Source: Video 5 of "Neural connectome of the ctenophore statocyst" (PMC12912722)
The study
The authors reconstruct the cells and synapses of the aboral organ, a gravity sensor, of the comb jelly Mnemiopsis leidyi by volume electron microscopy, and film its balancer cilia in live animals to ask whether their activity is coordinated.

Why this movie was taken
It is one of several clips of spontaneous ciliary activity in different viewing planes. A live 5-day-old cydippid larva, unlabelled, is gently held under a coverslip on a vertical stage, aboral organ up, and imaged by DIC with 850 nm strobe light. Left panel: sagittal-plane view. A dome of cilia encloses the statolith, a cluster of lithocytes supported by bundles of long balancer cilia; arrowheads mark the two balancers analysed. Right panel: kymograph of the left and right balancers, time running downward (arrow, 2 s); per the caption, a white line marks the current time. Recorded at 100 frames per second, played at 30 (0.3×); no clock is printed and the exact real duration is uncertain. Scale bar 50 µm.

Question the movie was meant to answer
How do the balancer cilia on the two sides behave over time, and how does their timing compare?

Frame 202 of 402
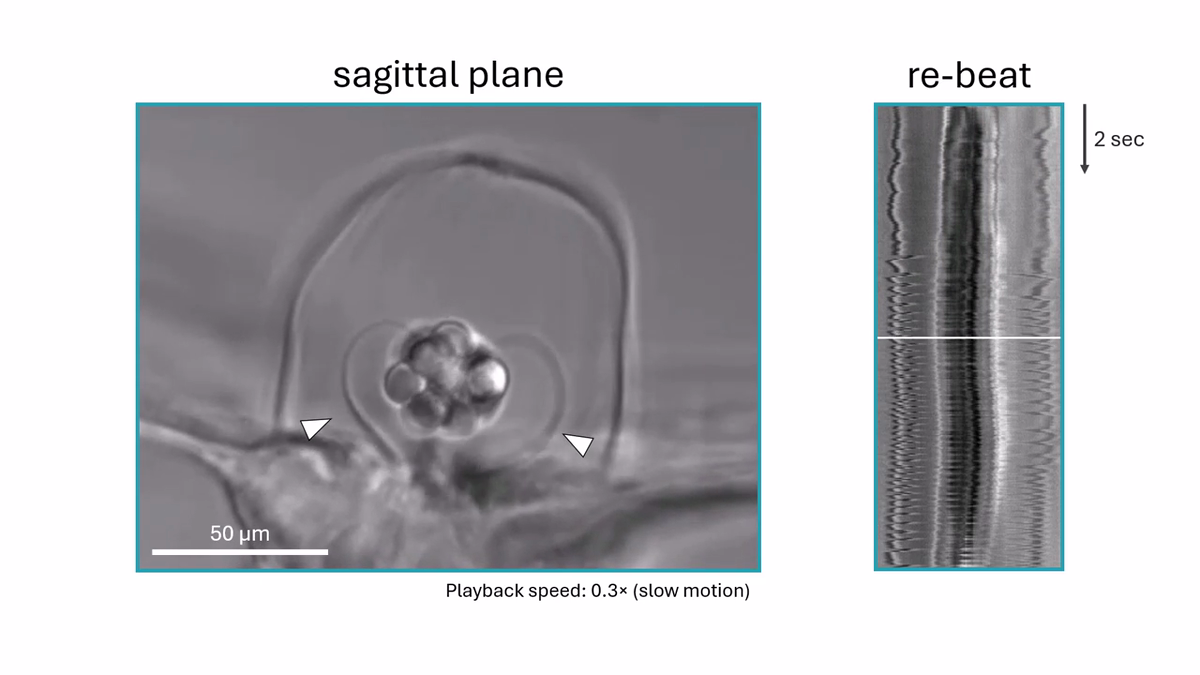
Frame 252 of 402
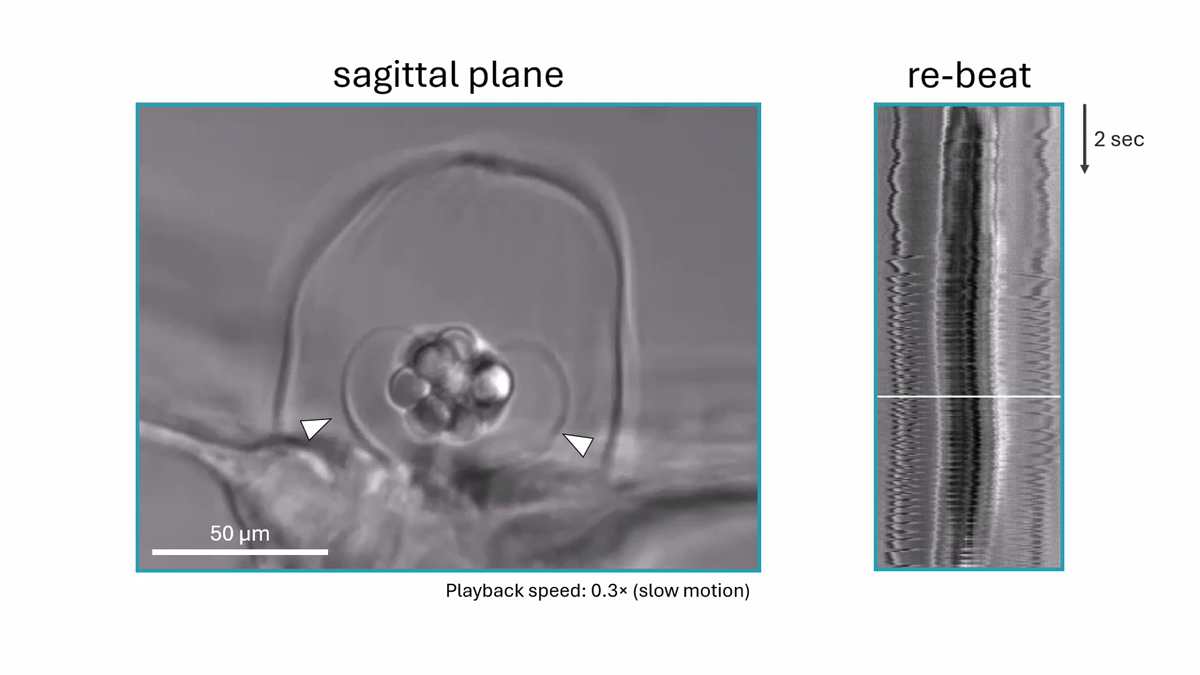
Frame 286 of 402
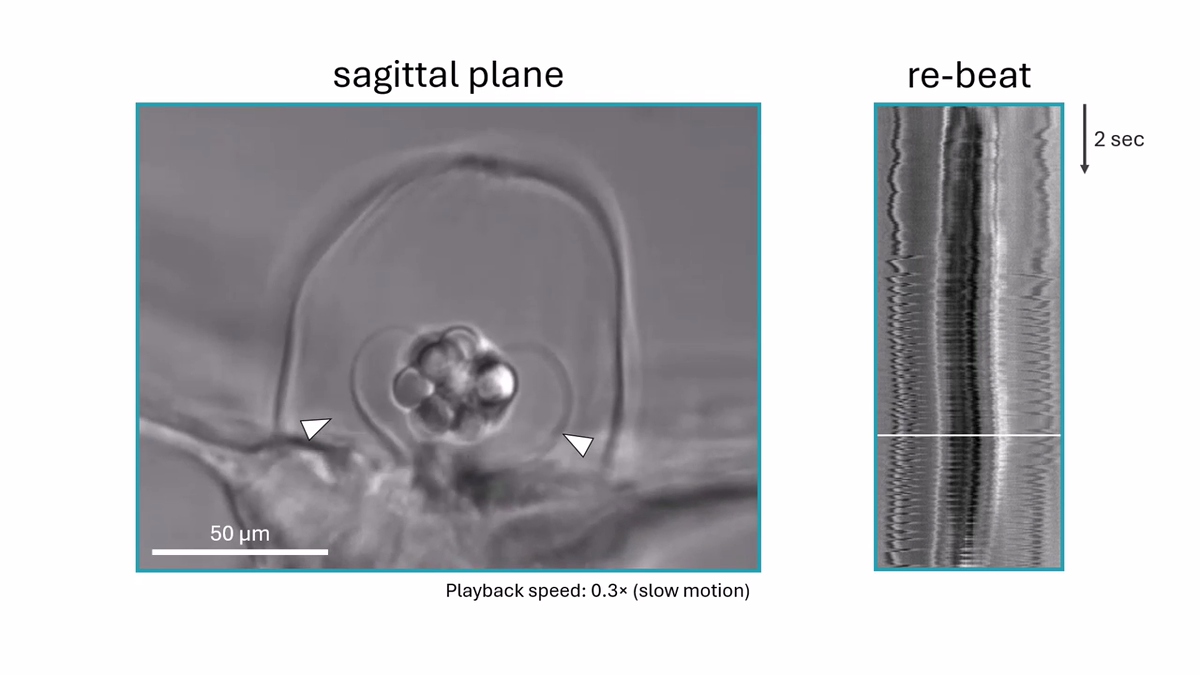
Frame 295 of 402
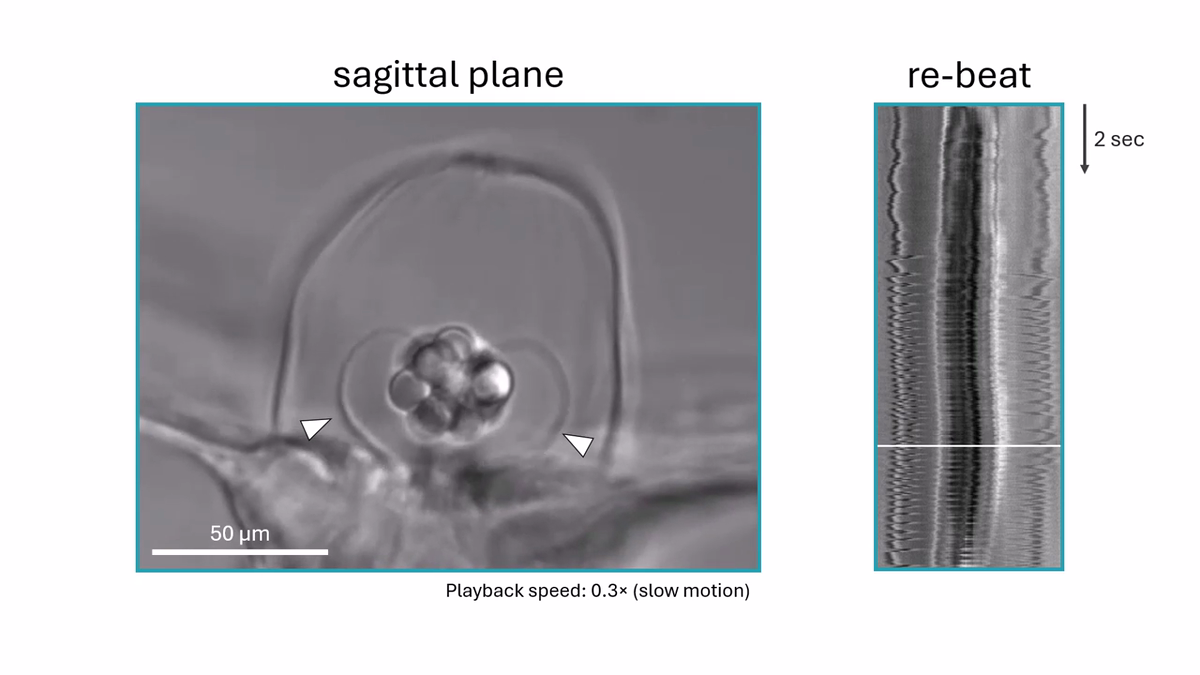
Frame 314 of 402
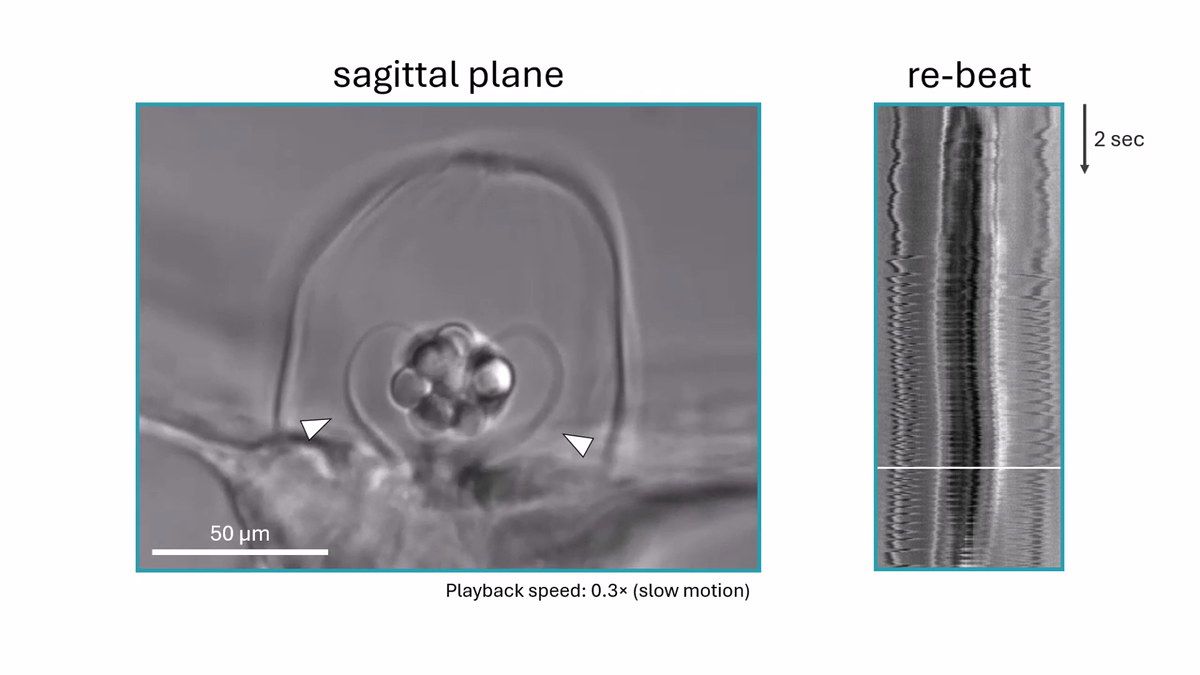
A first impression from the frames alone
The slower balancer strokes almost only together with a leader stroke, often on every second one (2:1-like entrainment). While the rates differed up to about twofold, nearly all of the second side's strokes fell within about a frame of a leader stroke, and the leader's other strokes went unanswered. Independent oscillators at these rates should slip through all phases. Inference: a shared periodic signal with response failures on one side, or subharmonic entrainment through the statolith or chamber fluid. Either would mean coordination persists when the frequencies look uncoupled, which a comparison of mean rates would miss.

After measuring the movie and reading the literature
Uneven balancers briefly align; 2:1 locking unproven
In one short stretch 10 of 12 strokes of the slower balance-organ cilia fell close to a stroke of the faster side, but chance alone gives nearly half, the alignment is lost elsewhere in the clip, and the clip is too short to tell brief weak coupling from coincidence.

Entrainment is not shown: alignment is not significant once the choice of window is allowed for (p = 0.06 to 0.25), and phase-locked 2:1 beating is found in 0 of 3 other testable movies. Nor is a brief lock excluded.

The balancers of a ctenophore statocyst are bundles of motile cilia supporting the statolith. After an arrest they restart, and here the two sides beat at different, changing rates. The first reader saw, in frames 206-313, the slower right side stroking almost only with the left.

The strokes are real. In that window the left made 21 and the right 12; the shafts move in opposite image directions, so this is not body wobble. Ten of 12 right strokes lie within 1.25 frames of a left one, but the left cycle is 5.3 frames, so chance gives 47%. Taken as given, the window beats interval-shuffled surrogates (p = 0.03 any phase, 0.004 in phase; onsets tighter). The right side skips in steps of two left strokes in 7 of 11 cases, one in 3 and three in 1, so 'often every second' holds but a fixed 2:1 does not.

Outside the window only 9 of 23 right strokes meet the criterion. Just before it they fall between left strokes, and after frame 350, when the right becomes faster, alignment is mixed. Whole-clip locking equals the surrogate level (0.16), although a sustained lock would have been detected. A brief lock is another matter: at one frame of jitter, about the scatter seen, the corrected test finds only 31% of simulated 12-stroke locks.

Video 4, apparently the same larva, is near one-to-one in phase for 11 strokes, then slips when the right slows. In Video 6 one side beats at about half rate for eight strokes, but its phase drifts 0.65 of a cycle (p = 0.24). Video 7 slips. In-phase tests on these three combine to p = 0.02, or 0.008 using Video 4 onsets; any-phase tests give 0.17 and 0.11. A weak in-phase pull is thus hinted at, not established, in a handful of clips, and its cause, neural or mechanical, is untested.

The paper analyses arrests, re-beats and beat frequency, and already plots roughly twofold side differences in some tentacular recordings. Lock and slip is known in coupled flagella. The two-minute raw recordings would decide, with a balancer or statolith manipulation for mechanism.

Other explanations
1. Transient n:m or subharmonic entrainment of the slow side. For: 10/12 near-coincident strokes; tight onset lags in frames 246-303 (picked afterwards); whole L strokes skipped; Video 6 steps near 2. Against: not significant after window correction; only 9/23 outside the window; Video 6 phase drifts about 0.65 of an L cycle; Video 4 slips rather than dropping to 2:1. About 8%.

2. Shared periodic neural drive with response failures on one side. For: all-or-none R strokes; shared ANN input to sagittal pairs in the paper. Against: R strokes fall between L strokes in frames 165-205 and again after 350. No neural recording. About 4%.

3. Mechanism of the weak pull, if real: statolith or chamber fluid, or nerve net. Statolith bands in the kymograph flicker with the L beat (by eye). These cannot be separated here.

4. Optical or motion artefact. For: shared brightness flicker did give false locking in my first Video 6 trace (R = 0.91), removed by shaft tracking. Against for Video 5: the sides move in opposite image directions and R is flat at unanswered L strokes. Under 5%.

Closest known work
Nearest: PMC3973360 (Wan 2014; opened): Chlamydomonas flagella; defines n:m locking and describes lock interrupted by slips, one flagellum about 30% faster in a slip. Same: lock and slip. Differs: one cell, thousands of beats, 1:1.

PMC4113993 (Brumley 2014; opened): fluid-coupled Volvox cells lock, slip or drift with spacing, frequency mismatch up to about 10%.

PMC5156917 (opened): intermittent high-order mode-locking of hair bundles to an imposed drive.

PMC12912722 (source; opened): same movies, no stroke-phase analysis found.

PMC10272528 (abstract only): ctenophore cilia pharmacology. Tamm 1980/1982 and Lowe 1997, cited by the source, not opened.

Left as new, if real: lock and slip between two separate ctenophore balancers at markedly unequal rates, in one clip.

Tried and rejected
Duplicate frames as cause: shift both sides equally. First Video 6 trace from brightness bands: rejected as shared flicker. Automatic Video 7 left traces were noisy; times were read by eye from the kymograph instead. Sub-threshold right deflection at unanswered left strokes: none seen, but those strokes are defined by lack of a right stroke. My earlier reading that the alignment is simply 'not real' was withdrawn after the transient-lock power test.

